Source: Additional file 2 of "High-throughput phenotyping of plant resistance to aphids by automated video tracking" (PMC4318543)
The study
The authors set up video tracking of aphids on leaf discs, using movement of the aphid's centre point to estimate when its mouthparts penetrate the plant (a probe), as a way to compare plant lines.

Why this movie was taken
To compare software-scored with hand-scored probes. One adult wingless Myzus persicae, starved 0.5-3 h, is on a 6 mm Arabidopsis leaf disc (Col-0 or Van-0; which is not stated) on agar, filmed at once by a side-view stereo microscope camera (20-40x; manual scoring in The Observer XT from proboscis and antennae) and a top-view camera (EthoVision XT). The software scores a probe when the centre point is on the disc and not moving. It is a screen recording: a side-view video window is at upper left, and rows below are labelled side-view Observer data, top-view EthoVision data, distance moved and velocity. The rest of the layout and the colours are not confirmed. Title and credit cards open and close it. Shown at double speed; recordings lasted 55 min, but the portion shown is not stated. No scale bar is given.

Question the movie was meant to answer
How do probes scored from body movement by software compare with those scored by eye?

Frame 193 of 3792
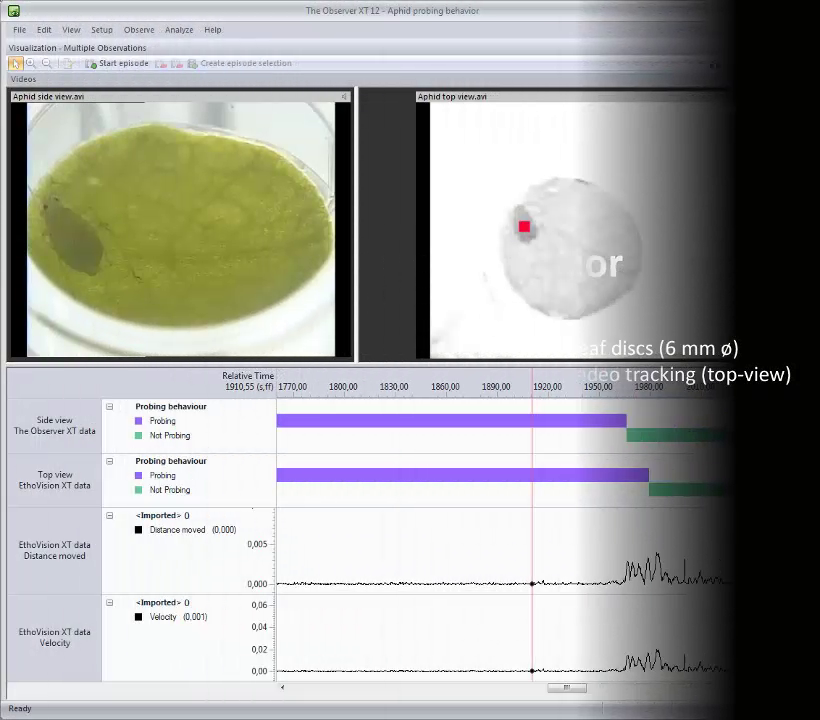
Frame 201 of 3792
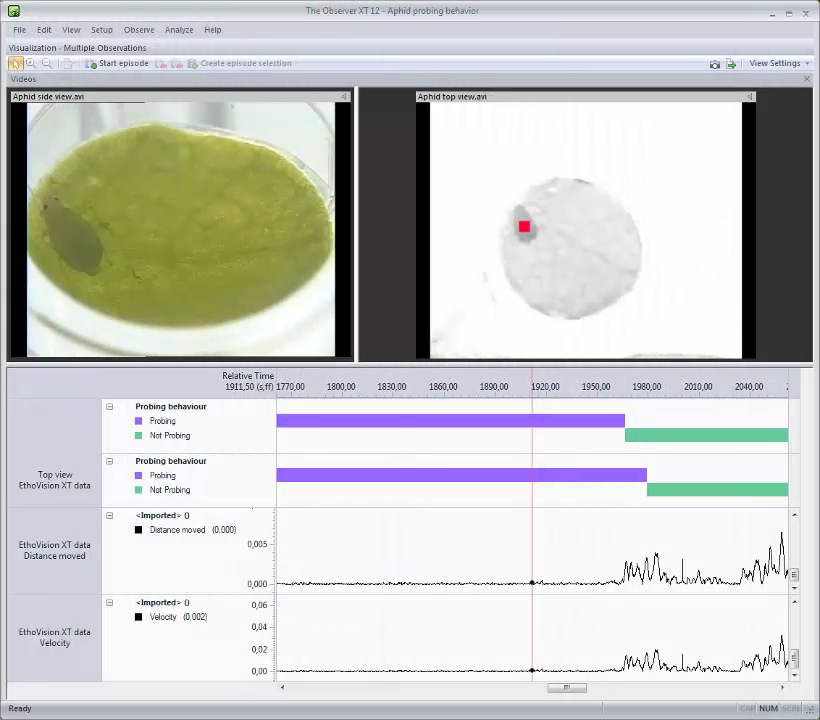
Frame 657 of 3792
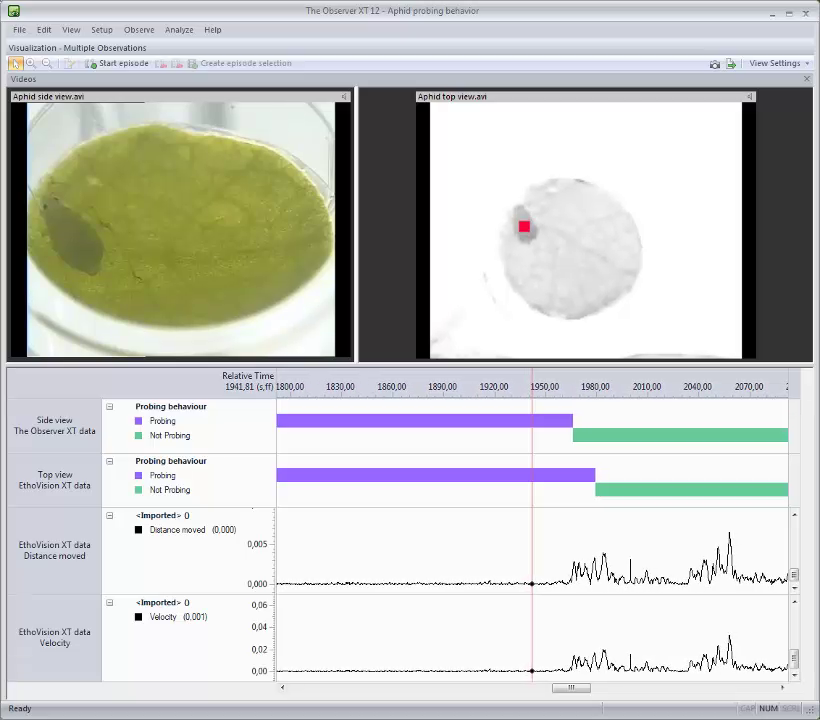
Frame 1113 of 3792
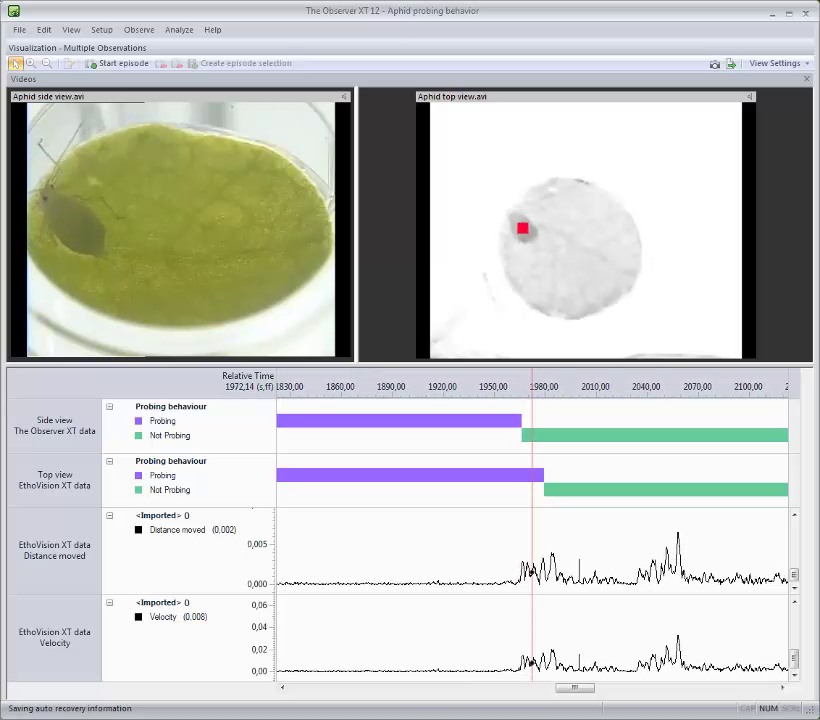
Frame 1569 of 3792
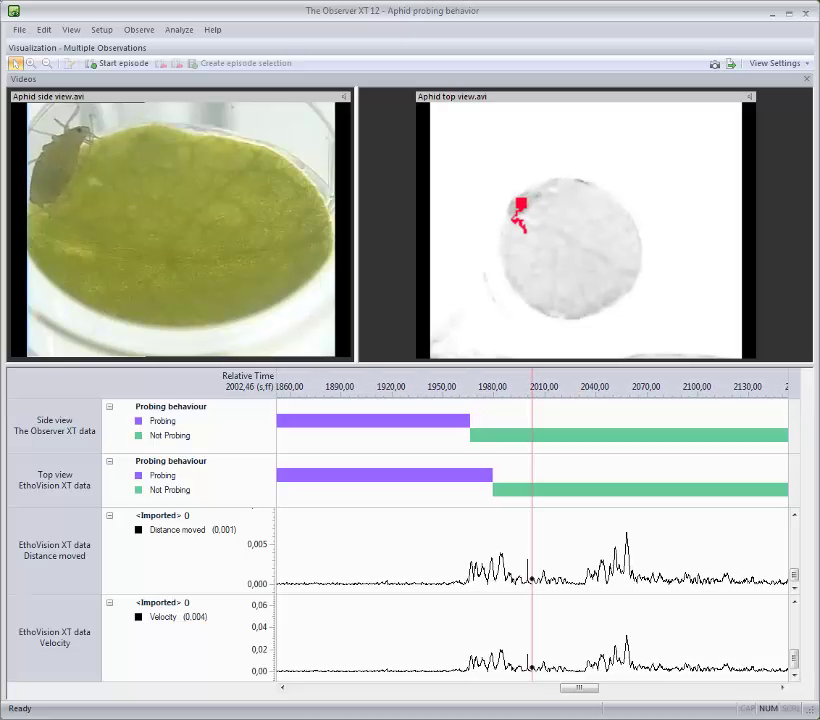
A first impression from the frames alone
Antenna starts moving about 13 s before the scored end of the first probe, while the body is still. Seen: from about 1954 s a fine appendage, probably an antenna, swings beside a motionless body. By about 1964 s an antenna passes the disc margin. The observer ends the probe at about 1967 s, when the movement trace first rises, and the software ends it at about 1980 s. Velocity stays at 0.000-0.002 until the body moves. Known: probing aphids often hold their antennae back, and inserted stylets limit body movement. Inference: the head may return to sensing while the stylets are still being withdrawn, so the antenna could show the end of a probe earlier than the centre point, roughly 26 s before the software does here. Alternatively, antennae may move throughout a probe without any link to withdrawal. This is one event, with a thin structure seen only in part.

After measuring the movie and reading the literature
Aphid moves an antenna before ending a probe
In the one probe ending filmed, an aphid began moving an antenna about 12 seconds before the human scorer ended the probe and about 4 seconds before its head shifted, but its rear outline changed almost at once too, and a second start from rest in the same film showed no such early antenna movement.

The test this claim needs most, electrical recording or a view of the mouthparts over many probes, cannot be run on this film. Two tests that could be run came out partly against it. With one onset rule for all parts, the rear outline of the body changed at 1954.1 s, only half a second after the antenna at 1953.6 s, and the hind-leg area changed earlier still, at 1952.7 s. And when the aphid later stood still and then walked off at 2037 s, the antenna did not move seconds ahead. The antennal lead is therefore seen at 1 of 1 probe ends and 1 of 2 starts from rest.

What is seen: for about 40 seconds the leaf beside the thorax is unchanged. Then a thin line, most likely an antenna, sweeps over the leaf from about 1953.6 to 1959 s, well above leaf controls, and a similar line stands beyond the disc margin from 1964.4 s. The head begins to shift at 1957.4 s, the body outline drifts by several pixels after about 1960 s, and the observer ends the probe at about 1965.5 s, the software at 1978.7 s. Leads over those scores carry about 3 s of uncertainty, because video and trace are slightly out of step. The centre-point trace stays flat through the early shifts, so a flat trace did not mean a still body.

What is untested: the cause. The sequence fits an aphid leaving its probing posture, and an earlier lurch of the body came without an antennal sweep, which mildly favours a link with leaving. But an antenna also drifted at 2024-2032 s on a nearly still body, away from any probe end, and the aphid then stood with its antennae trailing back while both rows said not probing. Antennal movement or posture alone is therefore not a dependable sign. The stylets may have been in, coming out or already out.

The paper already uses the cue: hand-scored endings required antennae moved upward with the proboscis removed or, if hidden, followed by locomotion. The software's lateness follows from its speed and two-second rule. It runs opposite to the paper's average, where software stops early. Figures 1 to 4 and Additional file 1 give no antennal lead time. What remains is the timing of one event, for one aphid, of a known scoring cue.

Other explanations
1. Antennae move now and then on a resting aphid, and this one fell near the end (0.25). For: the 2024-2032 s drift, one probe end. Against: none in the 42 s before. 
2. Stylets already out by 1954 s, aphid standing and sensing (0.25; compatible with leaving). For: at 2031-2036 s it stands still, antennae trailing, while both rows say not probing. Against: nothing decisive; mouthparts hidden. 
3. The whole body begins a slight shift at 1952.7-1954.1 s and the antenna is merely the easiest part to see (0.35; compatible with leaving). For: hind leg and rear outline onsets. Against: eye unmoved until 1957.4 s. 
4. Appendage is a leg (0.1). Against: hind leg seen separately, later an antenna in front. 
5. Compression artefact (under 0.03): coherent over ten frames, control flat. 
6. Row/video misalignment of about 3 s (real) changes leads over score rows, not order within the side view.

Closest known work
Nearest: PMC4318543 (opened; the source). Same: antennae moving upward marks a probe end. Left as new: only the timing in one event. PMC7826508 (opened at matches): cites pea aphid work scoring antennal movements and stylet withdrawal under alarm pheromone; provoked, other species, no timing in the passages read. PMC6049905 and PMC8130970 (opened at matches): electrical recording in a spittlebug and an adelgid; nothing on antennae at withdrawal in the passages read. PMC7005137 and PMC8622697 (opened): no match for antennae. Early work combining electrical recording and video of aphids, recalled from memory, was not found.

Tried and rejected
My first draft said antenna-before-body was secure; a common onset rule did not bear this out for the rear outline, so it is withdrawn and kept only for head and walking. Phase correlation of the body crop sticks to the leaf and the eye crop jumps from 1962 s. The centroid steps by about 1 px at 1938-1949 s from compression refreshes. Whole-window difference mixes parts and served only for alignment; its first run failed for memory. The antenna line in the second rest has low contrast (about 4-7 grey levels) and is lost after 2036.5 s, so its x after that is not used. Additional file 3 cannot show antennae.

